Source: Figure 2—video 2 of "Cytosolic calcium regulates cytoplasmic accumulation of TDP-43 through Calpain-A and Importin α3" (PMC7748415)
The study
The authors use Drosophila sensory neurons to ask what controls whether the ALS-linked protein TDP-43 (fly version: TBPH) sits in the nucleus or the cytoplasm. One factor they test is calcium inside the cell, which they try to manipulate genetically and with light.

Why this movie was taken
It is a check of the light-stimulation method. It shows one class IV dendritic arborization (C4da) sensory neuron in a larva (120 h after egg laying), imaged live by confocal microscopy. The neuron expresses channelrhodopsin (ChR2), a channel opened by blue light (470 nm), and the red calcium sensor R-GECO1 (label "RGECO"; brighter when calcium rises). For such experiments larvae were raised in the dark on food with all-trans-retinal, which channelrhodopsin needs. No TDP-43 or TBPH marker is in this genotype. Single panel; the label "Light on" marks stimulation. No clock is printed and the frame interval is not stated. Scale bar 5 µm.

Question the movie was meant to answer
Does the calcium signal in this neuron differ before and after the light is switched on, and if so where and how?

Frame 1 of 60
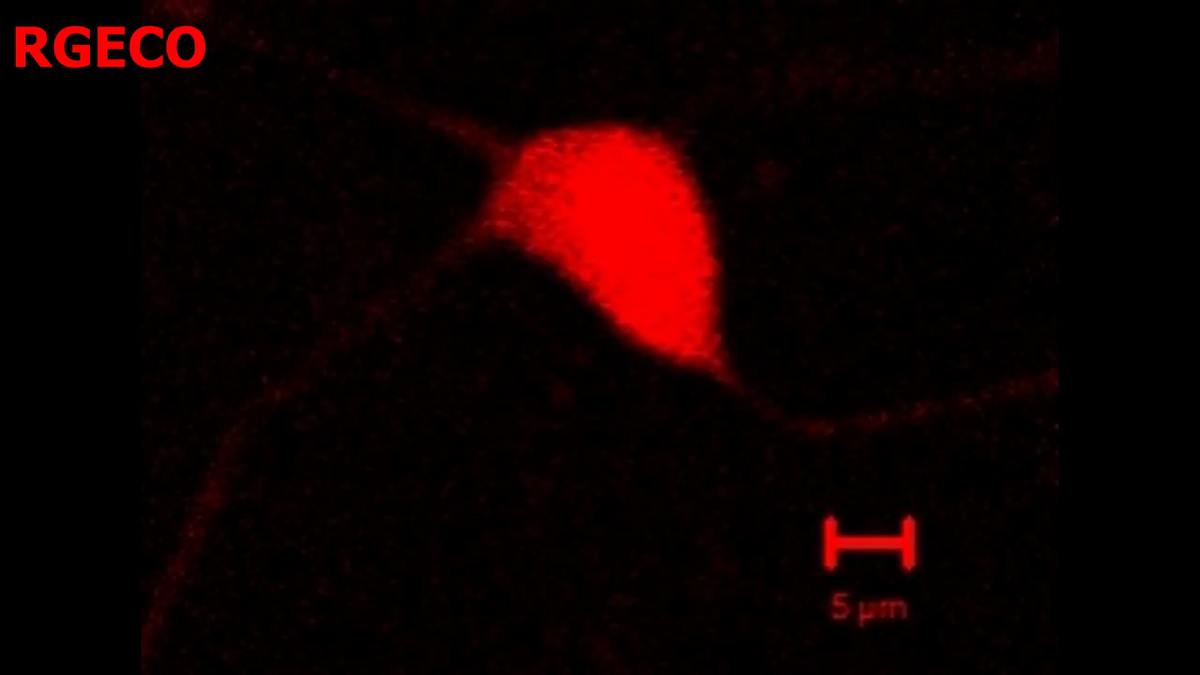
This C4da neuron is a nociceptor of the larval body wall: its dendrites spread beneath the epidermis to detect noxious heat, harsh touch and short-wavelength light, and one axon carries spikes to the ventral nerve cord. Calcium normally stays low because pumps and exchangers remove it, and it rises when depolarization opens voltage-gated calcium channels. The experiment tests whether ChR2, a cation channel, can trigger that rise. ChR2 passes some calcium itself, but most would probably enter through voltage-gated channels. Two alternatives matter: C4da neurons are intrinsically sensitive to blue light, and R-GECO1 is known to brighten under blue light without a calcium change.

The neuron is in its pre-stimulation state, with no "Light on" label. R-GECO1 already shines strongly in the soma, while the processes leaving its two ends are only just visible; which one is the axon is unclear. That contrast need not mean higher somatic calcium, since the thick soma holds far more sensor than a thin neurite. Baseline brightness likewise reflects sensor amount as well as resting calcium. Much of the soma is at display saturation, with no nucleus distinguishable, so a further rise would show best in the dimmer cytoplasm at the dendrite-bearing end, probably, and in the neurites.

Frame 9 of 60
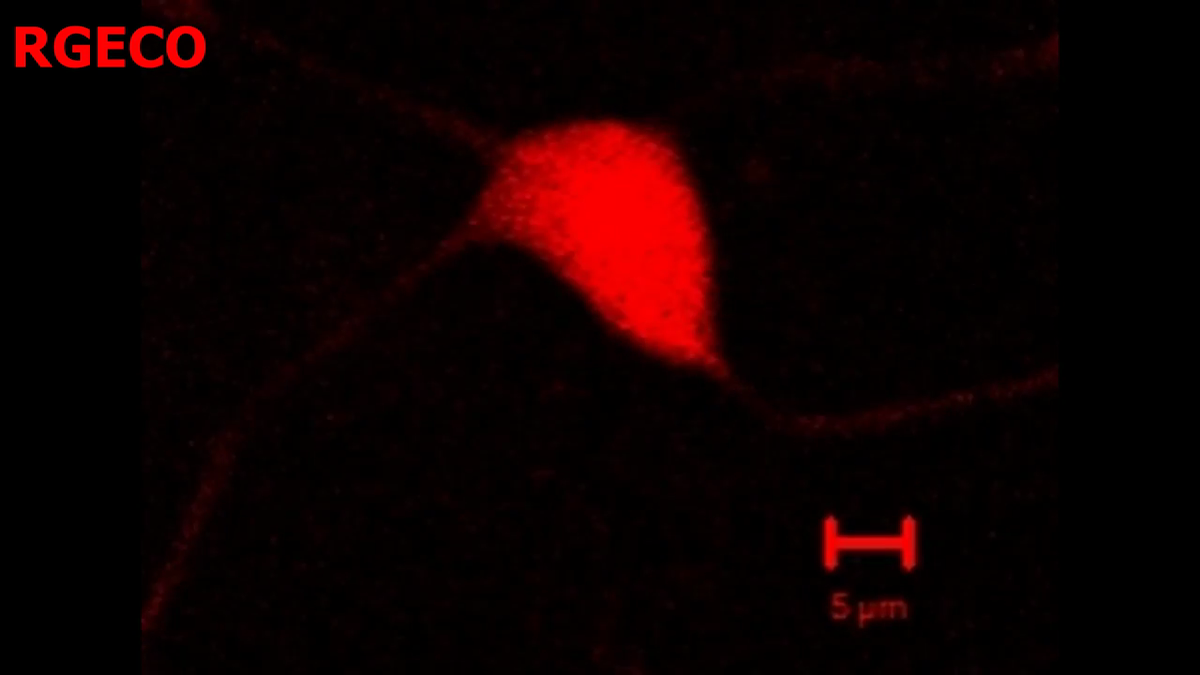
The neuron stays at rest before stimulation: no "Light on" label has appeared, and neither the soma nor the neurites show a calcium transient. R-GECO1 drifts downward in the soma, where the saturated core shrinks by roughly a third and the unsaturated cytoplasm at the dendrite-bearing end dims by about a tenth, while the thin processes stay about equally faint. A gradual slide is not what a spike burst would produce. The cell body also drifts about a third of a micrometre, so a focus shift probably contributes, which would fit a fall seen in the soma and not in the neurites. Reversible dimming of the sensor or a slow fall in resting calcium could add to it.

The absence of any rise shows a stable state, but cannot exclude that the light exciting R-GECO1 already drives ChR2 a little, since a steady drive would be part of this baseline. Ordinary bleaching could not explain a later brightening. R-GECO1, however, also has a dim state from which blue light can return it to the bright one (PMC3586699), so recovery from that state would remain possible.

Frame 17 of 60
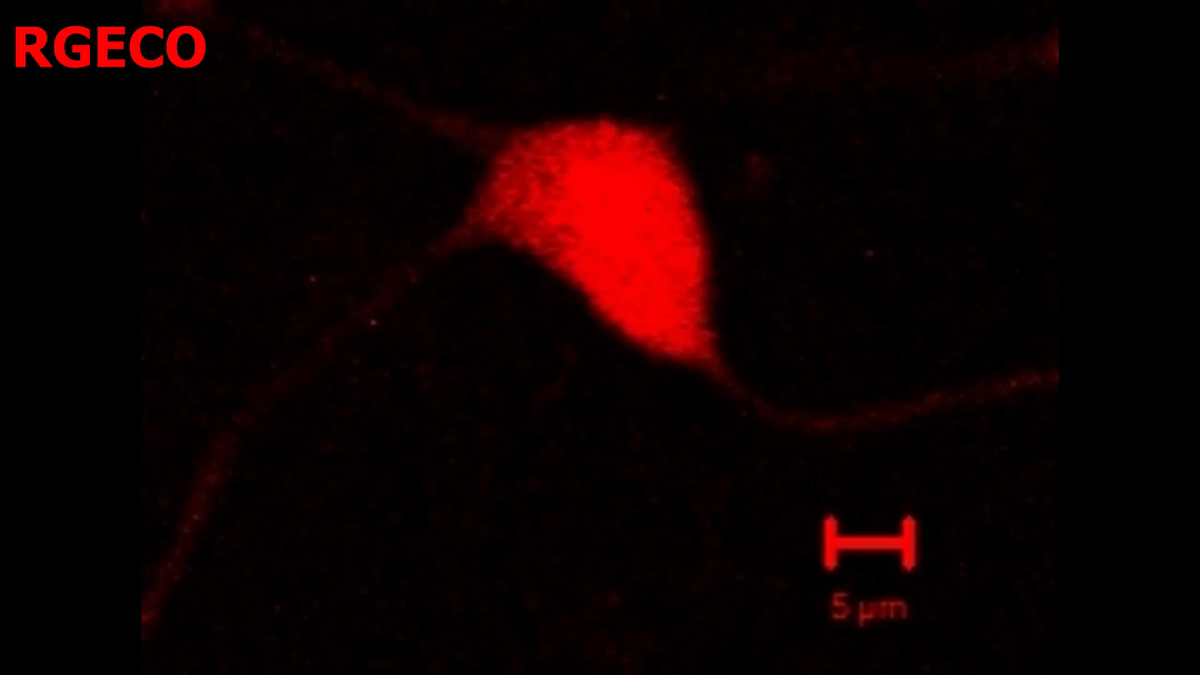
The neuron remains at rest, still with no "Light on" label, and no calcium transient appears in the soma or neurites. R-GECO1 continues its slow slide: the saturated core of the soma contracts slightly and grows grainier, with no step or rebound. The main processes at both ends stay faint but visible, while the very dim neurite beside the soma fades along its inner stretch. This uneven change suggests that a small focus shift contributes alongside bleaching, although a slight fall in resting calcium is not excluded.

In other recordings, unstimulated C4da neurons fire spikes at a low rate, so a flat trace need not mean electrical silence. Isolated spikes would probably admit too little calcium for R-GECO1 to show here, especially in the saturated soma. What this baseline does show is that the neuron produces no large spontaneous calcium events over this stretch that could be confused with a light-evoked response.

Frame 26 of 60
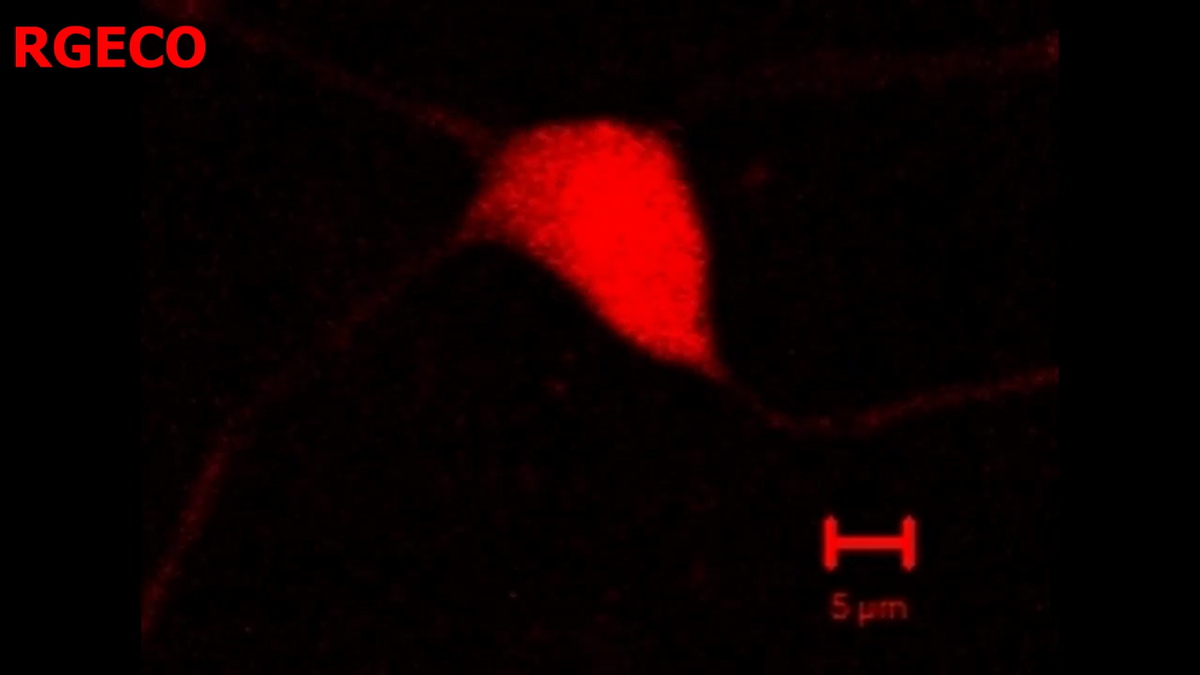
The neuron is still at rest, with no "Light on" label and no calcium transient: R-GECO1 in the soma slips by only a few percent more, including in the unsaturated cytoplasm at the dendrite-bearing end, where a rise would be easiest to see.

The neurites do not change together. The very dim process beside the soma regains its inner stretch, while the process at the opposite end becomes fainter close to the cell body. The cell body has now almost stopped moving, shifting by less than a tenth of a micrometre, and differences of this kind come and go between successive images at such low signal. They are therefore probably noise or a slight focus change, although a small local calcium difference cannot be strictly excluded. For the coming stimulation, a brightening confined to one thin neurite would be weak evidence; a rise in the soma margins and several processes together would be more convincing.

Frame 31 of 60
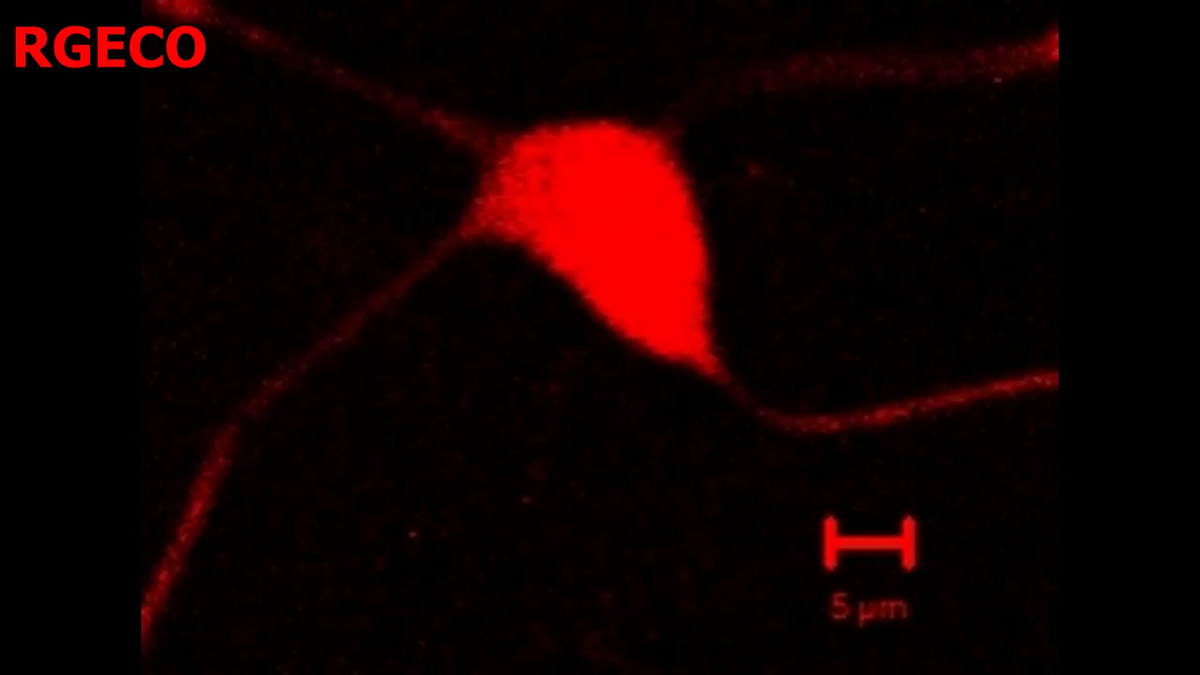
The neuron now shows an abrupt, cell-wide R-GECO1 rise, the pattern expected if depolarization has let calcium in through voltage-gated channels across the soma and neurites. No rise precedes it through frame 30; the signal then steps up within one frame. The soma's saturated core spreads toward the dendrite-bearing end, whose unsaturated cytoplasm brightens about one and a half times, while the processes rise about twofold near the soma and threefold farther out. The very dim neurite rises with them and can now be followed to the soma's shoulder, so it is probably a branch of this cell. This meets the earlier criterion. The soma keeps its outline and position, so the uneven focus shifts seen before explain it poorly. A small fluorescent spot just outside the neuron does not brighten, which argues against a general increase in excitation, detection or stray light.

The "Light on" label is still absent. Stimulation may have begun just before the label, or the neuron may have fired a spontaneous burst. If blue light is already on, a direct effect on R-GECO1 could also produce a simultaneous step. A larger proportional rise in thin neurites would suit entry through the membrane, because they have more surface per volume, but saturation and display scaling prevent a firm comparison with the soma. One frame cannot show whether the rise lasts.

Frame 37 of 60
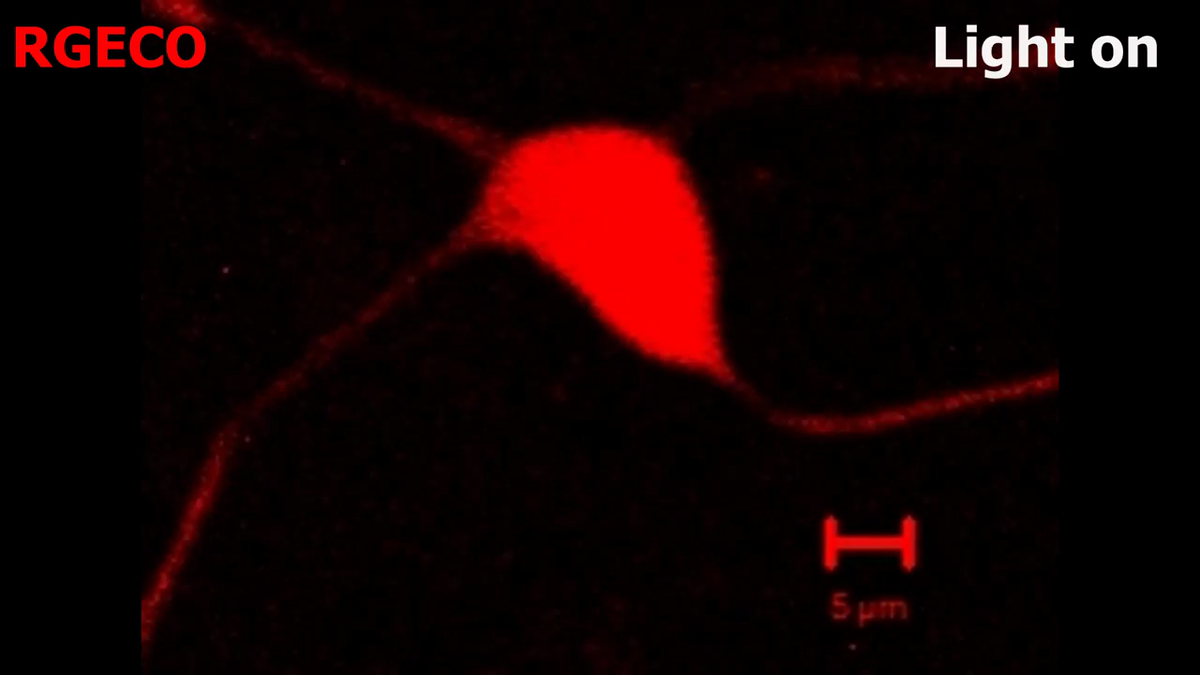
The neuron holds its raised R-GECO1 signal under the light, as expected if ChR2 stays partly open and keeps it depolarized, so that calcium entry roughly balances removal by pumps and exchangers. "Light on" appears at frame 32, but frames 31 to 33 repeat one acquired image, so the rise and the label belong to the same image and their order cannot be told. This close timing and the lack of decay make the isolated spontaneous burst suggested earlier less likely.

The soma has not finished rising: its unsaturated cytoplasm at the dendrite-bearing end gains roughly another 15% in the first new image after the step and then levels off, while the outer stretches of the main processes are already at their full level. A thick soma, with less membrane per volume, would be expected to fill more slowly than thin neurites, so calcium may have accumulated there for longer. As the soma also shifts by a few tenths of a micrometre, a focus change could contribute.

Persistence does not identify the cause: ongoing blue light could also sustain a direct effect on R-GECO1 or the neuron's own light response. Separating these would require controls without retinal or ChR2.

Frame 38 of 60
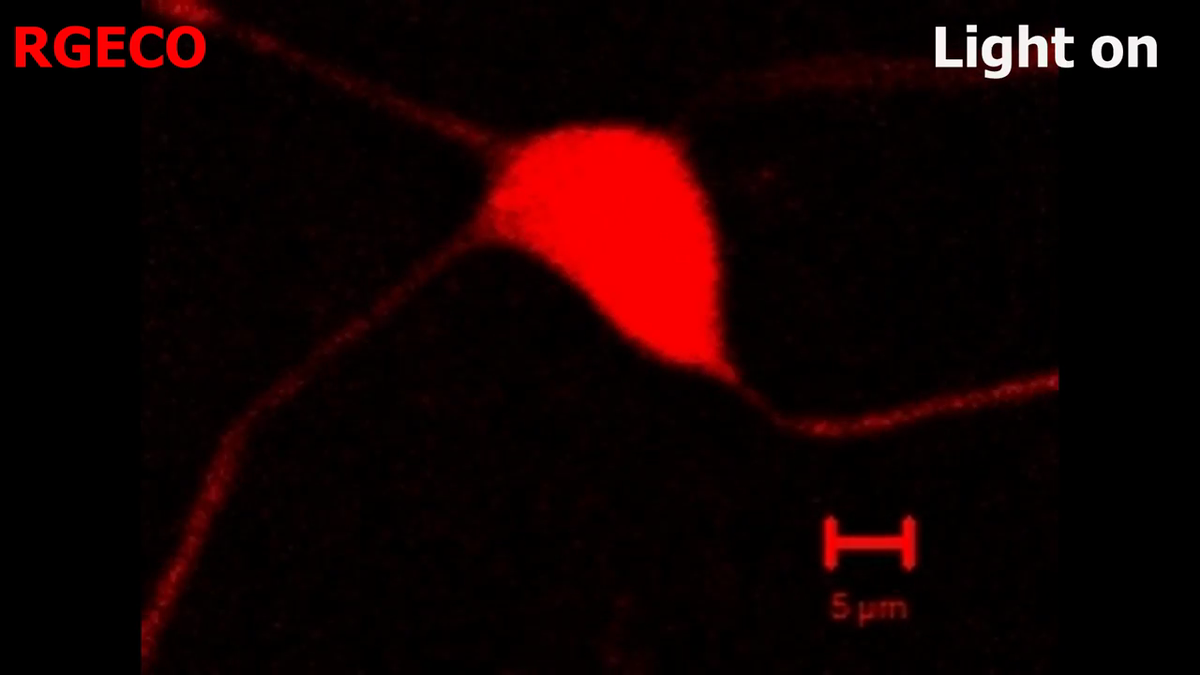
The neuron keeps its raised R-GECO1 signal with no new step or decay, so calcium, if that is what the sensor is reporting, remains high under continued light. The soma is still mostly saturated and the main processes at both ends stay visible at about their previous level.

What changes is mainly position. The soma and the lower dendrite-side process shift together by about 0.3 micrometre, and the inner stretch of the very dim neurite fades while the dendrite-bearing end of the soma brightens slightly. Such mixed changes fit a small movement of the body wall through the focal plane better than a local calcium change. Each of the three new images since the step has moved by 0.2 to 0.3 micrometre, more than any image-to-image shift before it, when the cell only drifted slowly and then lay almost still. C4da activation is known to trigger escape movements, and free larvae in the same study bend and roll under light, so this restlessness may be a muffled behavioural response in a mounted larva. One animal cannot establish that, and the cell could also move spontaneously or be reacting to the light itself.

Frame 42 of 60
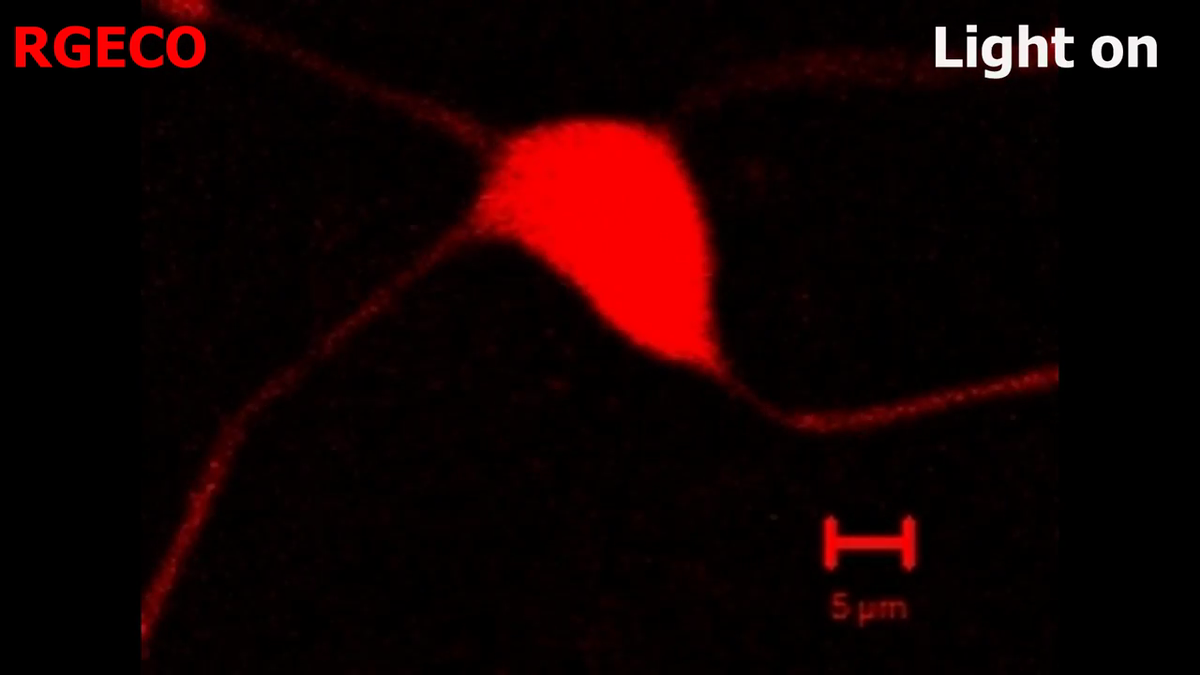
The neuron still holds its raised R-GECO1 signal under continued light, with neither a new step nor a return toward baseline. The soma remains saturated through most of its area and the main processes at both ends stay visible, so any calcium entry is probably still being matched by removal. The unsaturated cytoplasm at the dendrite-bearing end is also level, so the soma's slower climb after the step has reached its plateau, and the neurites show no shared drop.

The soma and its attached processes move together by about half a micrometre, back toward the position they held at the step. The soma stays clearly brighter there than it was at the step, so its later climb was not just a result of the sideways shift, although a change of depth is not excluded. The upper dendrite thins slightly where it meets the soma, and the inner stretch of the very dim neurite partly returns. These opposite changes again suggest body-wall movement rather than local calcium signals. This displacement, most of it within one new image, is larger than any single step before the light and adds to the impression that the tissue has become more restless.

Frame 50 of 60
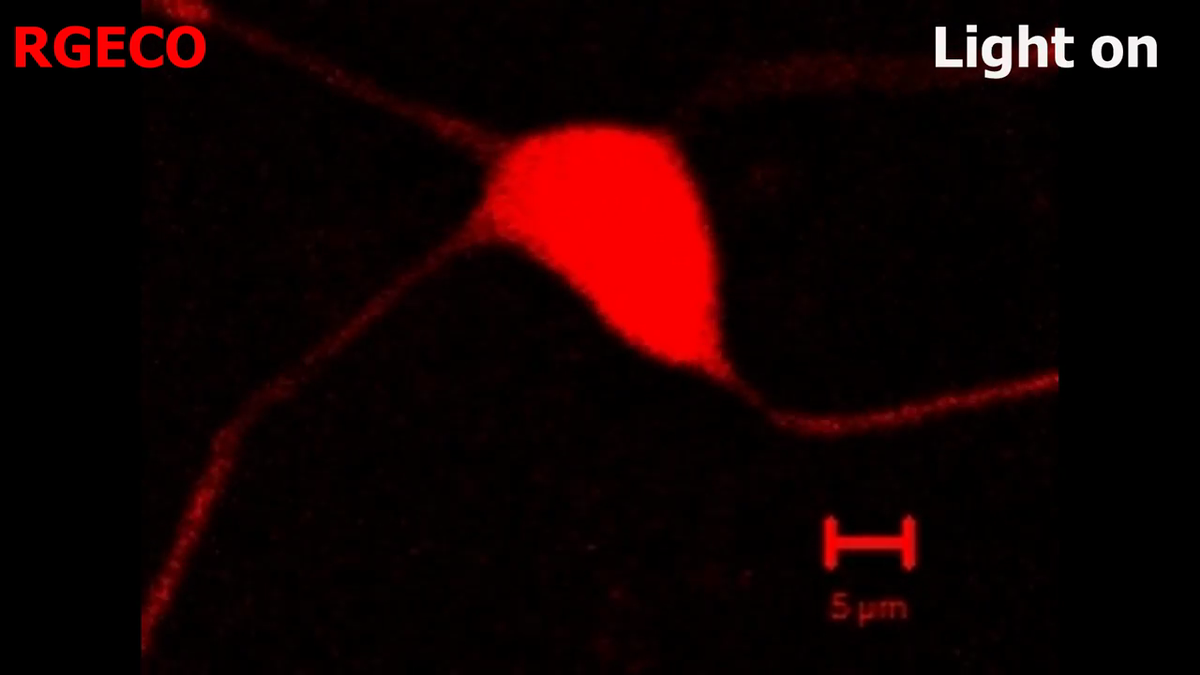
The neuron keeps its raised R-GECO1 signal under continued light, with no new step and no return toward baseline. The soma stays saturated and the main processes at both ends show no shared drop, so the plateau has now lasted about 20 movie frames, or roughly ten separate images, since many frames repeat.

In other work, ChR2 current peaks at light onset and then settles to a lower steady level as channels desensitize. No such early peak and relaxation is evident: the outer neurites remain within a few percent of their level at the step, and the unsaturated end of the soma is flat after its slower climb. If the sensor is reporting calcium, the remaining ChR2 current is probably enough to keep entry and removal near balance, though a direct, light-sustained effect on R-GECO1 would look equally flat.

The soma first settles and then jumps by about 0.4 micrometre, ending nearly that far from where it began. The very dim neurite stays joined to the soma's shoulder, with only small variations in brightness that need no local calcium signal.

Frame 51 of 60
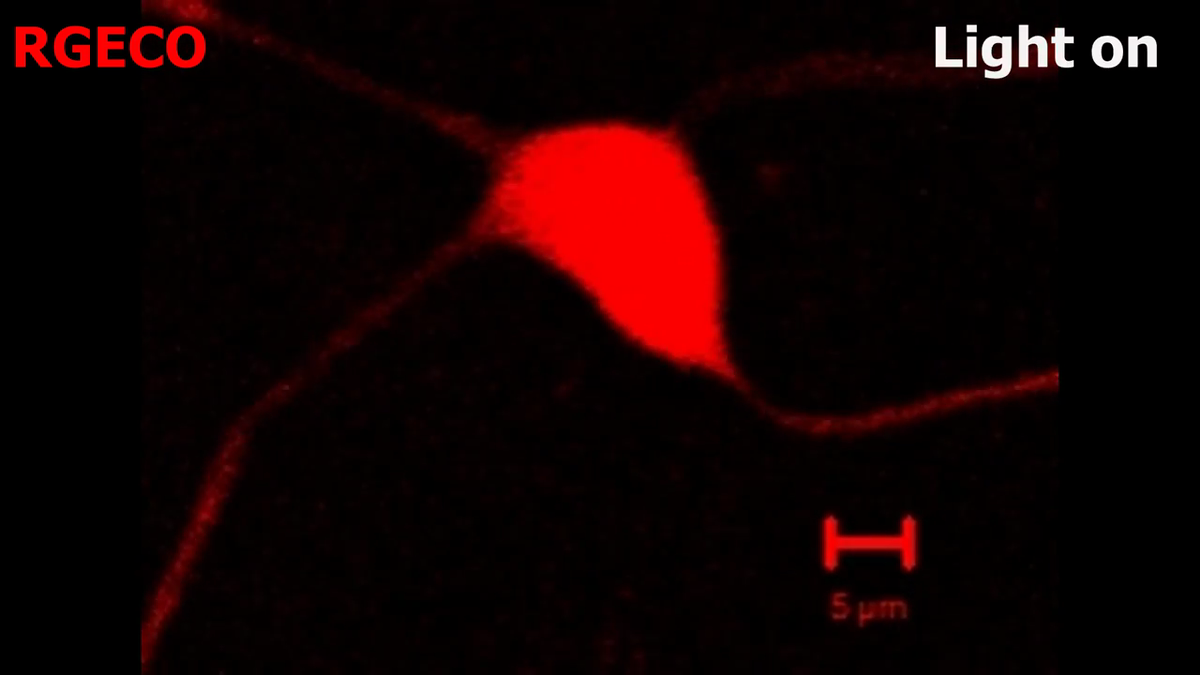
The neuron holds its raised R-GECO1 signal under continued light, and this one-frame step, here between two separate images, shows no new calcium event. The soma stays saturated and shifts by about 0.3 micrometre. The dendrite-bearing end becomes dimmer and grainier and the lower dendrite loses about an eighth of its signal, while the process at the opposite end weakens less. The outer stretch of the lower dendrite dimmed to a similar degree around frame 40, when the soma lay in nearly the same displaced position, and recovered when the cell moved back. A change tied to position in this way fits body-wall movement through the focal plane better than a fall in calcium, although saturation would hide small changes inside the soma.

The very dim neurite still reaches the soma's shoulder, as it has in most images since the step. This supports its being a branch of this same neuron lying mostly out of focus, which would explain why it brightened with the other processes. A separate neurite crossing at a different depth is not excluded.

